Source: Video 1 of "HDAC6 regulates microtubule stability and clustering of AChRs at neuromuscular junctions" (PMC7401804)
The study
The authors use C2C12 mouse myotubes and mouse muscles to ask what microtubule acetylation, and HDAC6, an enzyme that removes acetyl groups from tubulin, do at the postsynaptic side of the nerve-muscle junction.

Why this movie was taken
It follows existing receptor clusters over time under drug treatment. Myotubes differentiated for 4 days on Matrigel form clusters without nerve. Surface acetylcholine receptors were labelled once, at the start, with α-bungarotoxin–Alexa 488 (green), so receptors inserted later are not labelled. Three panels, left to right: CTL (DMSO vehicle), TubA (tubastatin A, 5 µM, a selective HDAC6 inhibitor), TSA (trichostatin A, 0.1 µM, a pan-HDAC inhibitor). Live imaging on an IncuCyte ZOOM at 37°C, one image every 30 min for 12 h; the printed clock reads 2 h in the first usable frame and 12 h in the last. No scale bar is visible in the frames seen.

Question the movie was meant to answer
What happens to the labelled receptor clusters over 12 h, and does it differ between vehicle, TubA and TSA?

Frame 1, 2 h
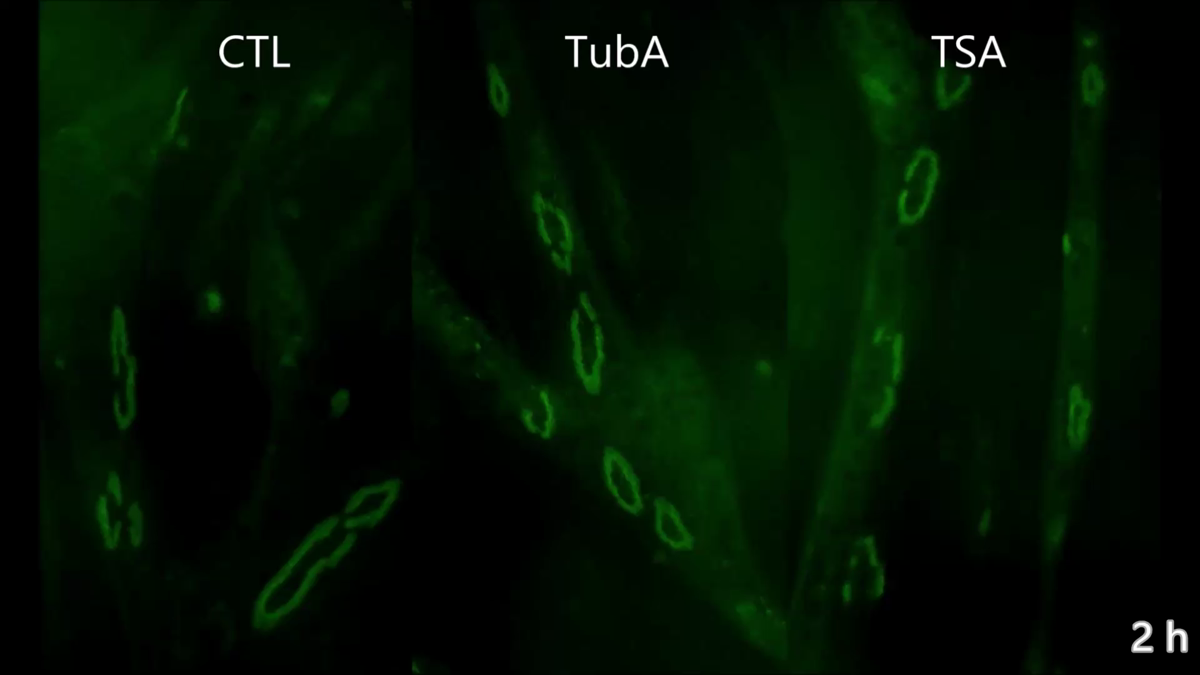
These are multinucleated myotubes that have built postsynaptic-like membrane without a nerve. On Matrigel, whose laminin is known to promote clustering, acetylcholine receptors are held together by the scaffold rapsyn and linked to cortical actin. In other work, podosome-like actin structures help open receptor-poor centres in such clusters, while microtubules captured near their edges support receptor delivery. A cluster lasts only while insertion, recycling and lateral trapping balance escape and endocytosis. HDAC6 deacetylates α-tubulin, so TubA should raise microtubule acetylation; TSA should too, but it also inhibits nuclear HDACs and can alter transcription.

Because bungarotoxin binds almost irreversibly and was given once, the signal follows the original receptors: fading could mean dispersal, internalisation and degradation, or bleaching, and newly inserted receptors are invisible.

At 2 h, myotubes in all three conditions hold mature-looking clusters, with receptors concentrated in rims around receptor-poor centres and most rings elongated along the myotube. Vehicle includes a long ring adjoining a smaller one; TubA has several ovals in series, and TSA has both closed and broken rings. Gaps occur in every condition, so they cannot yet be called drug effects. Faint puncta along one TubA myotube are probably internalised receptors or microclusters. Each cluster is best compared with its own start.

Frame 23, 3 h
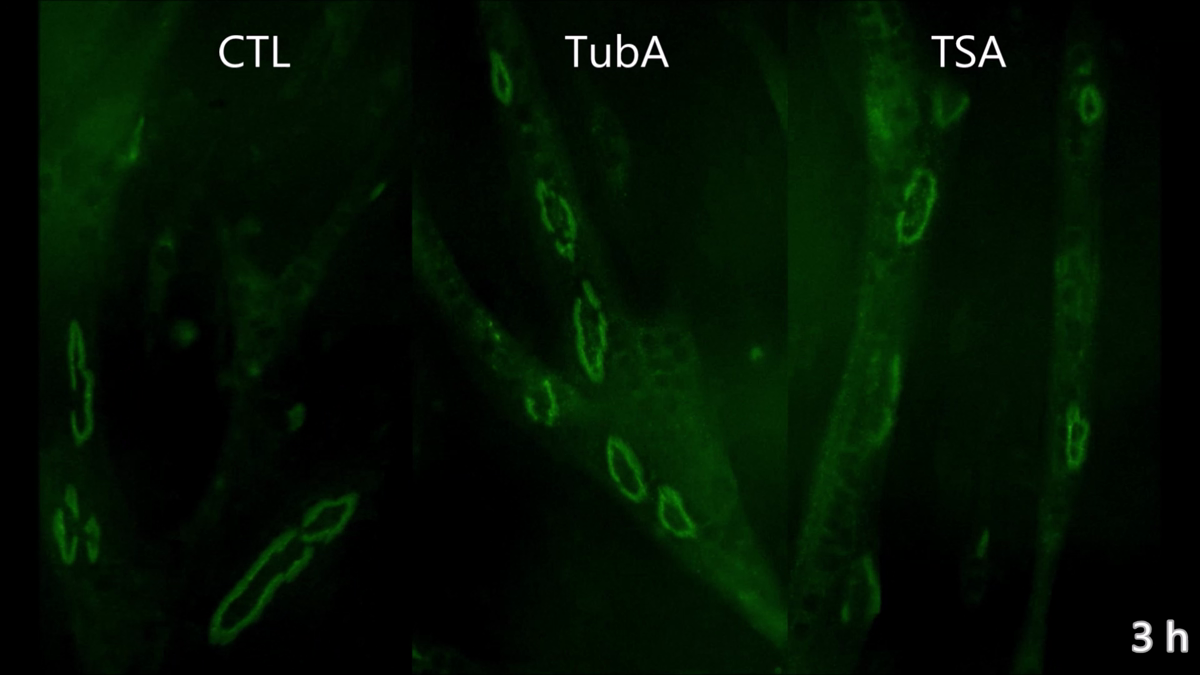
Over this hour, the scaffold holds most of the original receptors in place in all three conditions. The paired vehicle rings keep their shape, gaps and receptor-poor centres while moving together with their surroundings, so this is field drift, not receptor migration. The TubA ovals also persist, with only small changes in rim continuity. Lateral trapping by rapsyn and cortical actin probably still outweighs escape, and HDAC6 inhibition has not visibly dismantled the clusters.

TSA is more mixed: the two closed rings of the narrow myotube remain, and the lowest cluster of the wide myotube stays a gapped oval. The broken cluster midway down the wide myotube loses its inner strands and is left as a streak along the myotube's edge, and a small spot on the narrow myotube's edge fades. Receptors may be dispersing or being internalised there, but a tilt or focus change could do the same.

Cytoplasm now looks grainier around dark, round areas, probably nuclei, especially in the drug-treated myotubes. Internalised bungarotoxin could contribute, as could focus or autofluorescence, so this is not yet evidence of a drug effect.

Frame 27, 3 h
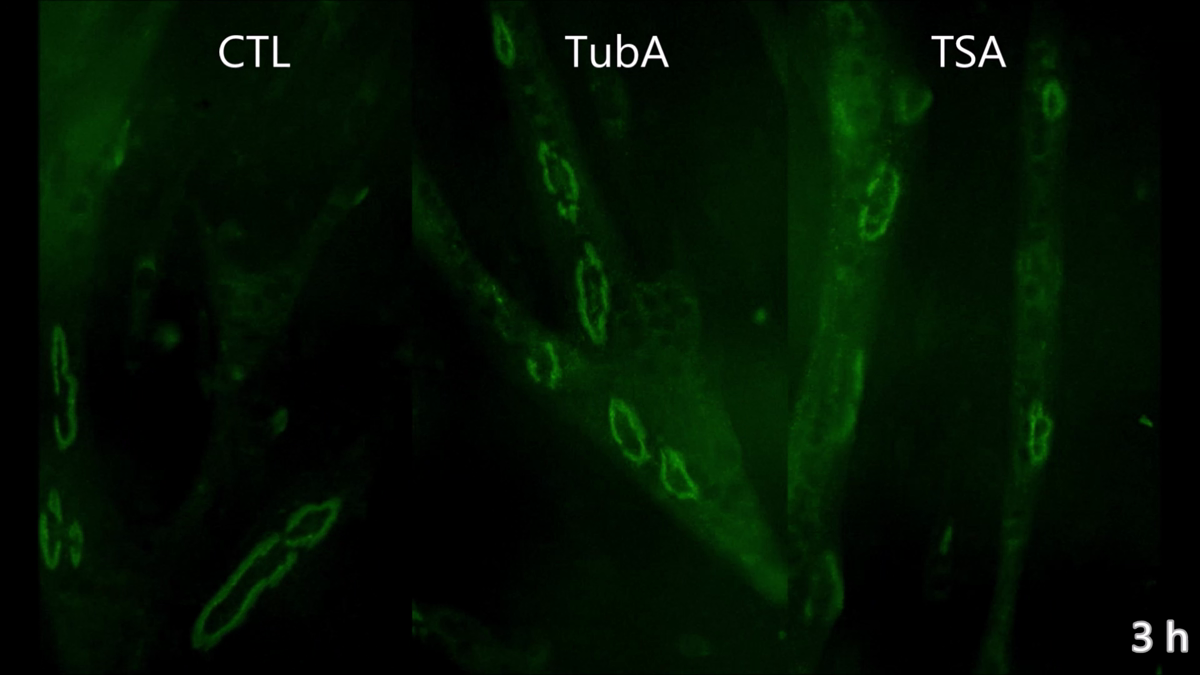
The original receptors stay anchored in all three conditions over this short step, a single new image and about 17 min by the printed clock. The paired vehicle rings and the TubA ovals keep their rims. All three fields shift as a whole, so individual clusters are not migrating.

The long TubA oval begins to gain label in its receptor-poor centre: interior signal rises from about 6% to 17% of the rim's, while the centre of the larger vehicle ring does not change. Receptors could be leaking inward from the rim or entering endosomes just beneath the membrane, though the field shift means focus may contribute.

The upper ring on the wide TSA myotube looks thinner and more broken along one side, with granules inside it, while its opposite rim persists. Uneven receptor loss, through weaker local trapping or endocytosis, could produce this, but a slight tilt or focus change could too. The lowest TSA cluster remains an oval.

Puncta remain in the TubA myotube but its brightest spots are weaker; if they are endosomes, they may have moved or left focus. No sustained difference between the drugs and vehicle is visible yet.

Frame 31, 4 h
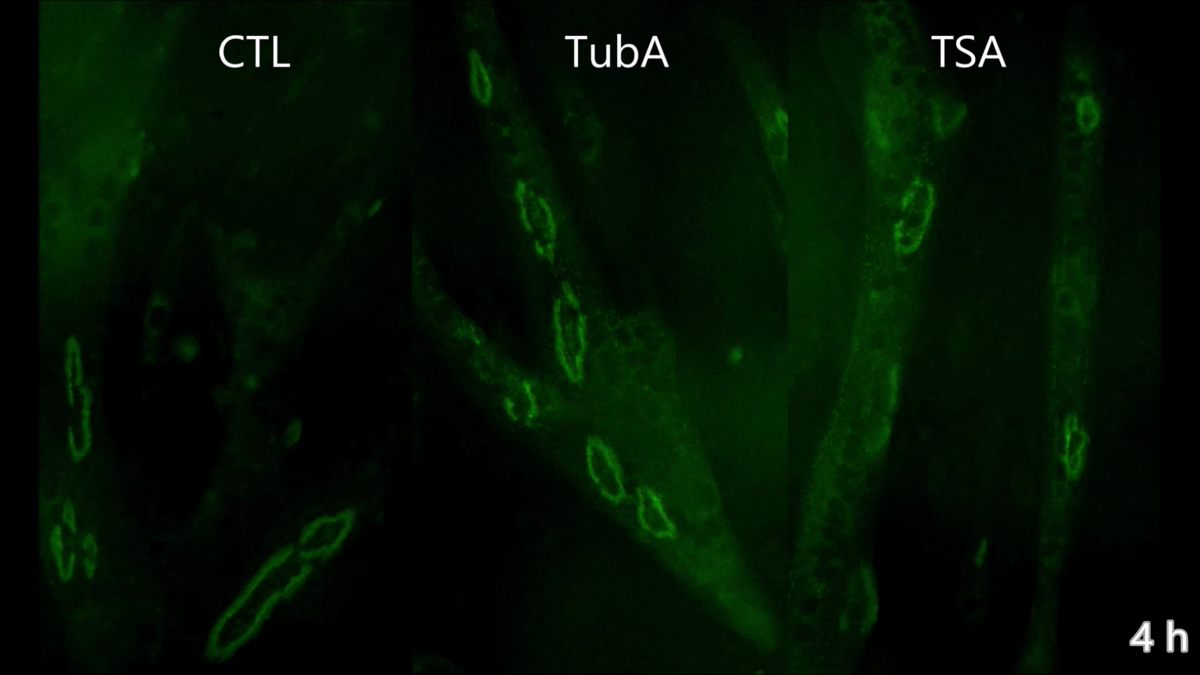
The scaffold still holds most of the original receptors two hours into the visible record, so retention outweighs loss in all three conditions. The paired vehicle rings keep their rims and receptor-poor centres, and the chain of TubA ovals keeps its rims while whole fields shift. Fine spots remain inside the long TubA oval now that its field has moved back, so its partial filling is probably real rather than a momentary focus effect. The small TubA cluster near the myotube junction remains an open, broken ring, as it was before, so its gaps are not a new response to HDAC6 inhibition.

In TSA, both rings on the narrow myotube and the upper ring on the wide one persist, so the earlier thinning of that upper ring has not progressed to collapse. The long edge-on streak midway down the wide myotube weakens, while rounded dark areas, probably nuclei, and fine puncta become clearer nearby. Receptors may be dispersing or entering endosomes there, but a changed focal plane would explain both changes together. A drug-specific difference in receptor retention is still not evident.

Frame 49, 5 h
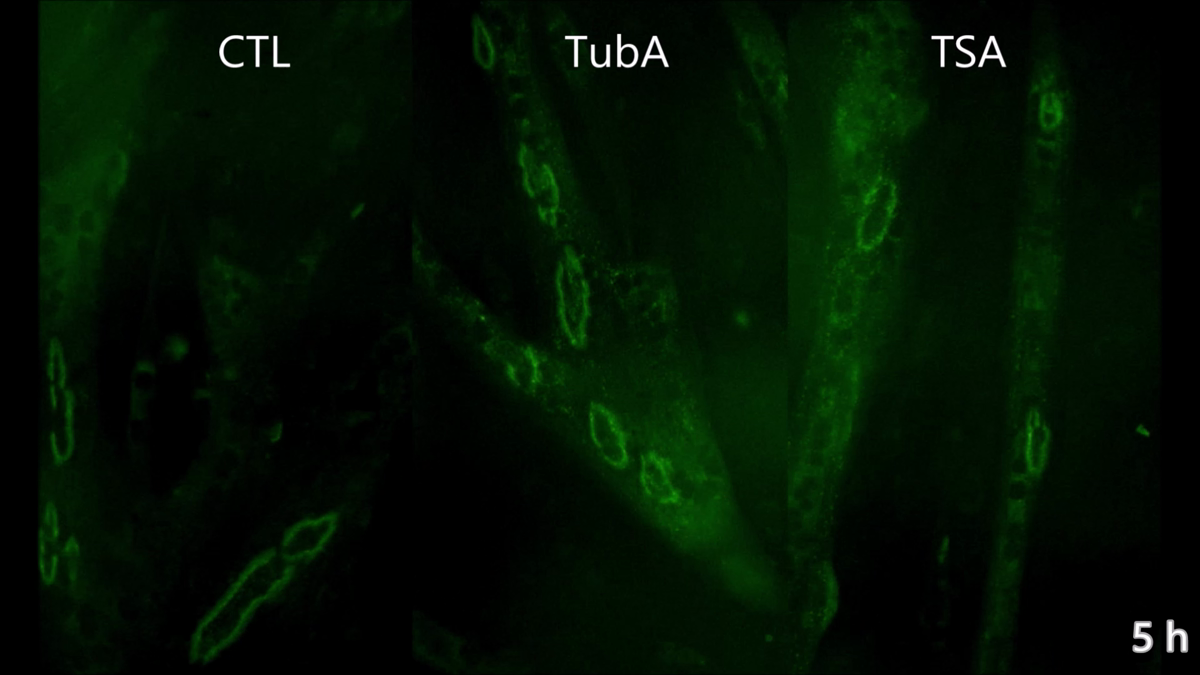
Labelled puncta multiply while the scaffold still anchors most of the original receptors. In the wide TSA myotube they become more numerous beside and below the upper ring and outline rounded dark areas, probably nuclei. Endosomes carrying bungarotoxin-bound receptors along perinuclear microtubules would fit, although autofluorescent granules or a deeper focal plane could add to this. Puncta also increase in vehicle, where they remain fewer.

That TSA ring remains an oval, and its broken side now looks more continuous. Because new receptors are unlabelled, refilling would need lateral movement or recycling of labelled ones; focus or tilt is simpler, which weakens the case for earlier local loss.

In TubA, the tapered end of the myotube beyond the paired ovals starts to swell and thin unevenly, as if losing its hold on the substrate. The lower of the paired ovals lies beside the swelling and becomes crumpled and patchy, perhaps because the membrane under it is being deformed, while its neighbour stays smooth. The centre of the long oval keeps filling with fine spots. The vehicle rings keep their outlines. Some heterogeneity is emerging, but not a clear difference in receptor retention.

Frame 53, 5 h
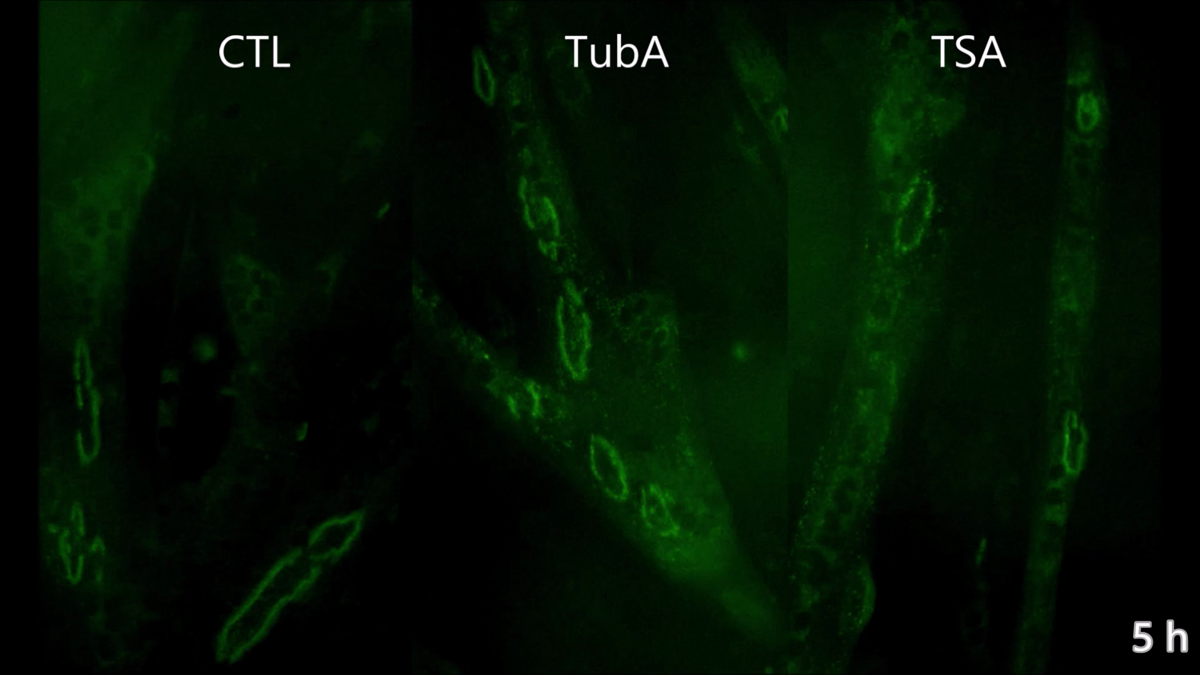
Most original receptors remain trapped in their scaffolds through one more image, about 17 min by the clock, but the upper ring on the wide TSA myotube looks less secure. Its rim becomes thinner and more beaded, and discrete puncta now lie just outside it. Small receptor patches may be breaking from the rim or entering endosomes nearby, though a focal shift accompanying the movement of the whole field could also reveal puncta and thin the rim. Both rings on the narrow TSA myotube persist, so this is not a general collapse under TSA.

The lower of the paired TubA ovals stays patchy, with dark, probably nuclear areas clearer beside it, while its neighbour remains smooth. The paired vehicle rings keep their outlines. Rounded dark areas are now also clearer in a vehicle myotube, so their visibility is not specific to the drugs; conspicuous puncta are still mainly in TubA and TSA, but unequal focus limits that comparison.

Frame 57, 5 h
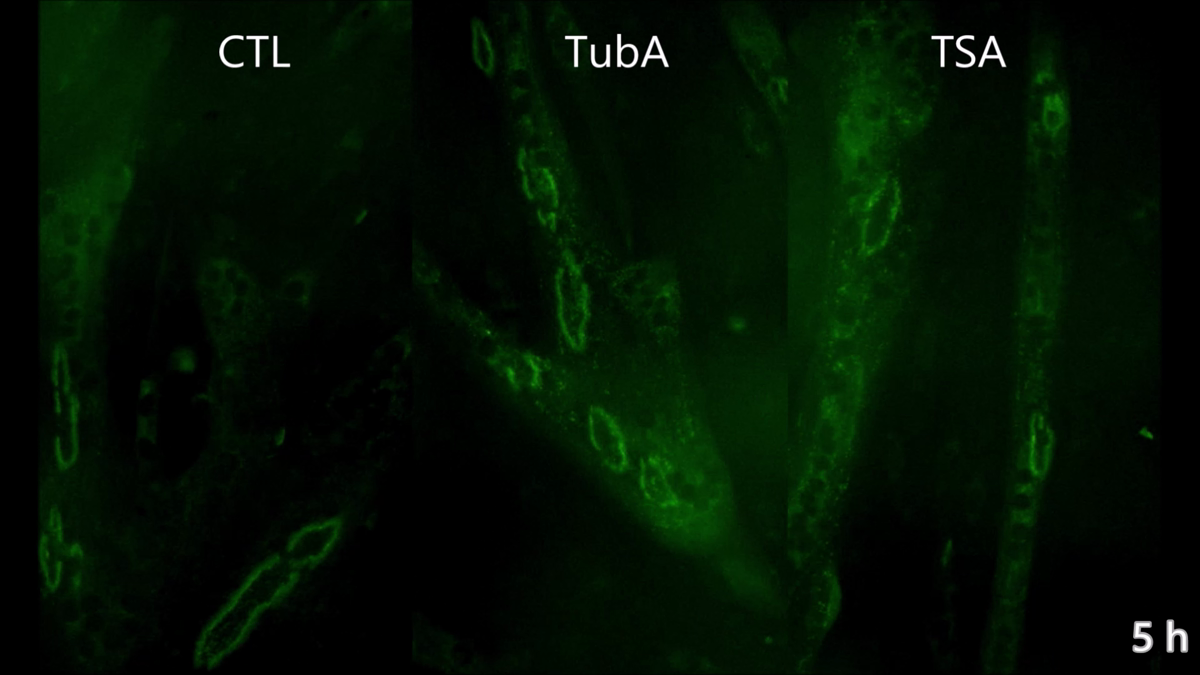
The scaffold still retains most of the original receptors, while the upper ring on the wide TSA myotube remains its least continuous cluster. Its far rim persists as a beaded line, but the side facing the myotube interior is thinner and interrupted, with a short spur beside the gap. Local untrapping or endocytosis could produce this, though a tilt as the field shifts remains possible. Several puncta just outside the opposite rim are no longer distinct, which weakens the idea that they were a growing stream of receptors leaving the ring.

Fine puncta are now clearer in the narrow TSA myotube, just above its lower ring. They could be endosomes carrying labelled receptors, but both rings there survive, so any internalisation has not emptied those clusters.

In TubA, the ovals persist and the lower of the pair stays patchy beside dark, probably nuclear areas. The paired vehicle rings keep their outlines, but fine spots begin to appear in the receptor-poor centre of the larger one. Labelled receptors therefore also redistribute without an inhibitor, into the cluster centre or into endosomes beneath it, and retention still does not clearly separate the treatments.

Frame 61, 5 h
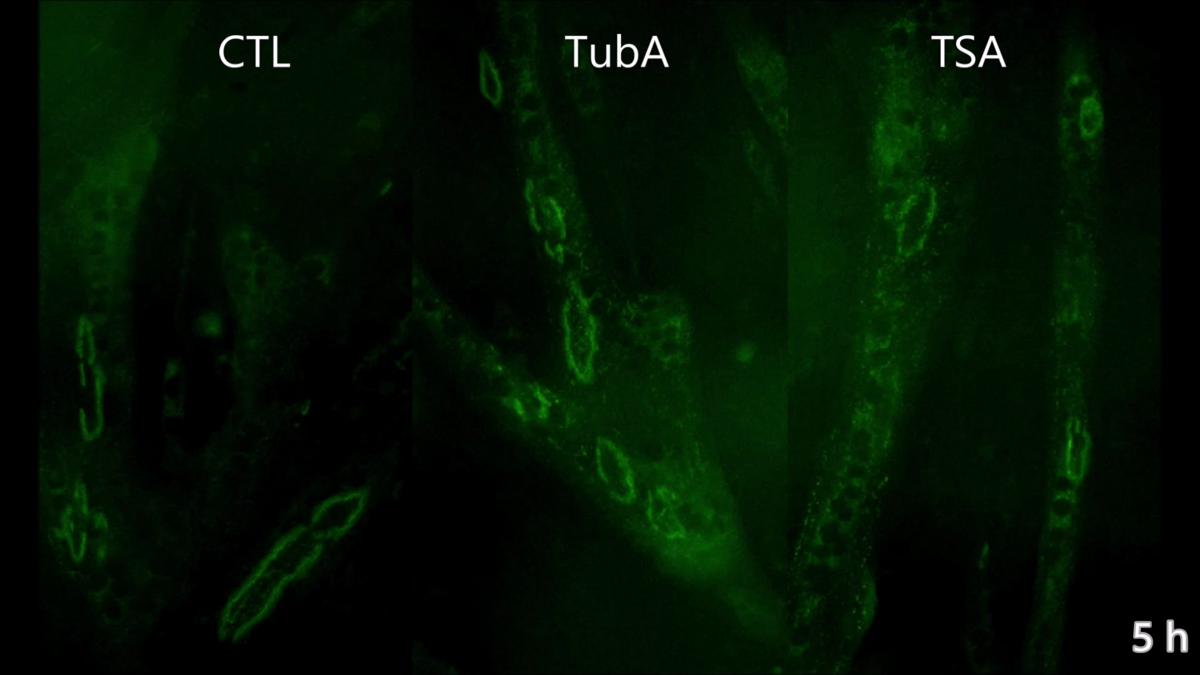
The scaffold continues to hold the original receptors in most clusters, but labelled material outside the rims is now more widespread. In the wide TSA myotube, fine puncta lie on both sides of its upper ring and along both edges of its lower part, where a row of round, dark, probably nuclear areas has become clearer. Bungarotoxin-bound receptors in endosomes would fit, but puncta at the edges could equally be small surface patches, and the clearer nuclei suggest that a deeper focal plane contributes. Puncta outside the upper ring have come and gone between images, so they are a poor measure of receptor loss there.

That ring remains an oval with its spur, so its weak side has not led to collapse. The lowest TSA cluster fades into a dotted edge, through loss or defocus. The lower of the paired TubA ovals looks more angular and broken beside the swollen end of its myotube, while its neighbour stays intact.

The paired vehicle rings keep their rims, and the spots in the centre of the larger one become more distinct. Puncta increase in the vehicle field too, so most of this traffic is probably ordinary turnover.

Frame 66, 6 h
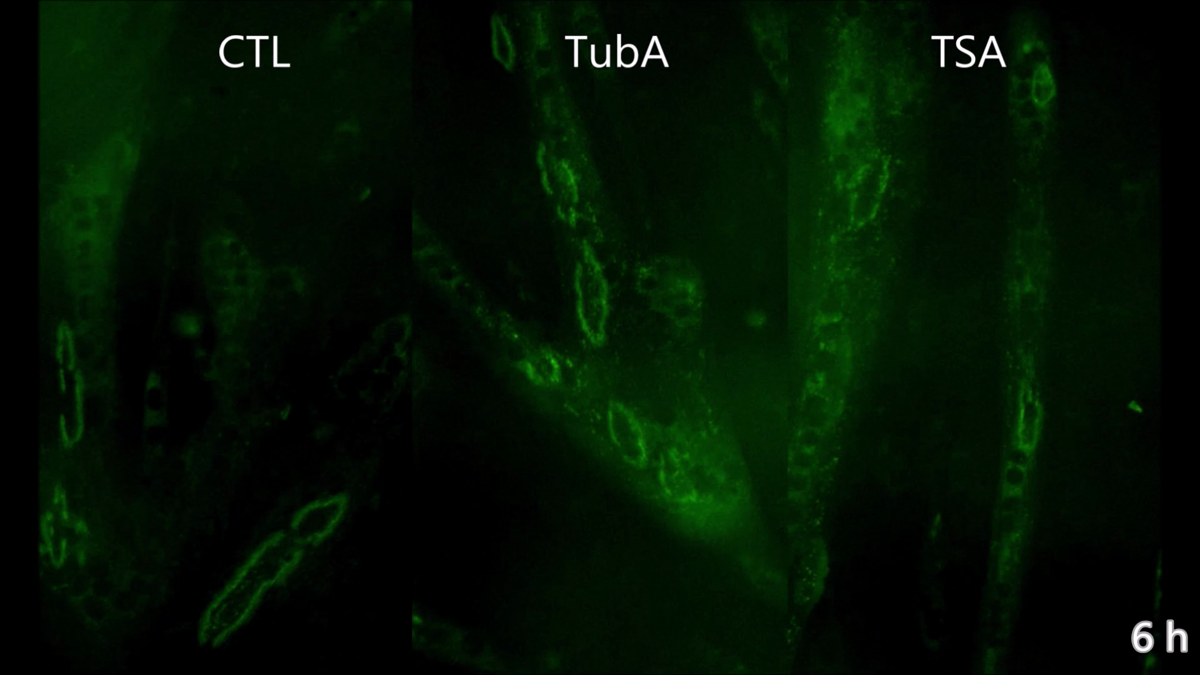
Receptor loss remains gradual and local at the upper ring of the wide TSA myotube. Its far rim is dimmer than at the start but still reads as a beaded, nearly continuous line, while the side facing the myotube interior stays interrupted and sits among granules. Weakened rapsyn-actin trapping could let receptors leave that side as microclusters or by endocytosis, but the TSA field also shifts strongly here, so tilt or focus could exaggerate the gap. The upper ring on the narrow TSA myotube stays closed, and the lower ring persists, so any loss remains uneven.

In TubA, the rounding end of the myotube grows brighter and thicker, its tapered tail shrinks to a thin remnant, and the lower of the paired ovals loses more of its outline in that thickened cytoplasm, while its neighbour stays smooth. The small broken cluster near the junction now reads as a compact ring, so focus probably accounted for some of its gaps.

The paired vehicle rings keep their shape. They are about a fifth dimmer than at the start, so modest dimming is not drug-specific and may include bleaching or ordinary turnover.

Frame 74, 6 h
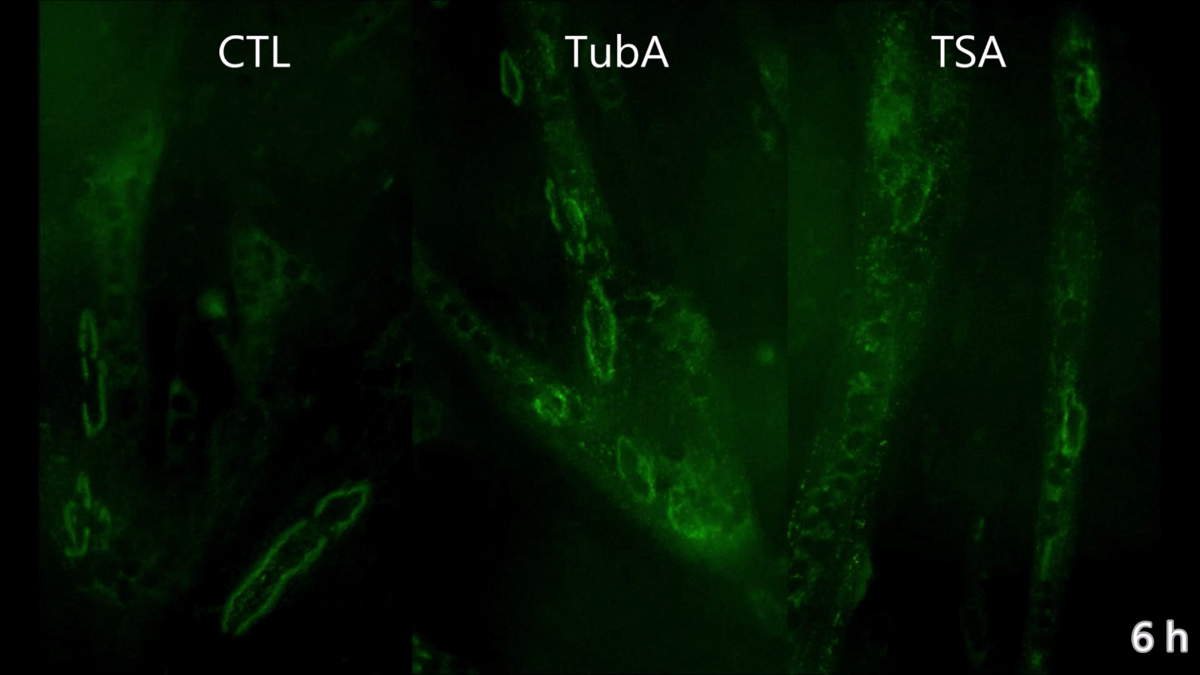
Labelled receptors in the wide TSA myotube look increasingly distributed among puncta, while most clusters elsewhere stay anchored. Over two new images, about half an hour by the clock, the short bar midway down this myotube breaks into granular patches around a round, probably nuclear area, and puncta become more conspicuous along the myotube's length. Untrapping followed by endocytosis and perinuclear transport would fit, although clearer nuclei again point to a focal contribution. The upper ring's interior-facing side is now mostly a scatter of spots, and its far rim is a thin, nearly continuous line. Both rings on the narrow TSA myotube persist.

In TubA, the tapered end of the myotube has drawn back: its tail is now a detached remnant and its tip is a rounded mass. Loss of adhesion or contraction could do this. The lower of the paired ovals regains a curved rim within this mass, which weakens the case for its progressive fragmentation, while its previously smooth neighbour looks thinner and fainter. The paired vehicle rings keep their rims, with more spots inside the larger one. Visible loss is therefore still local, strongest in one TSA myotube.

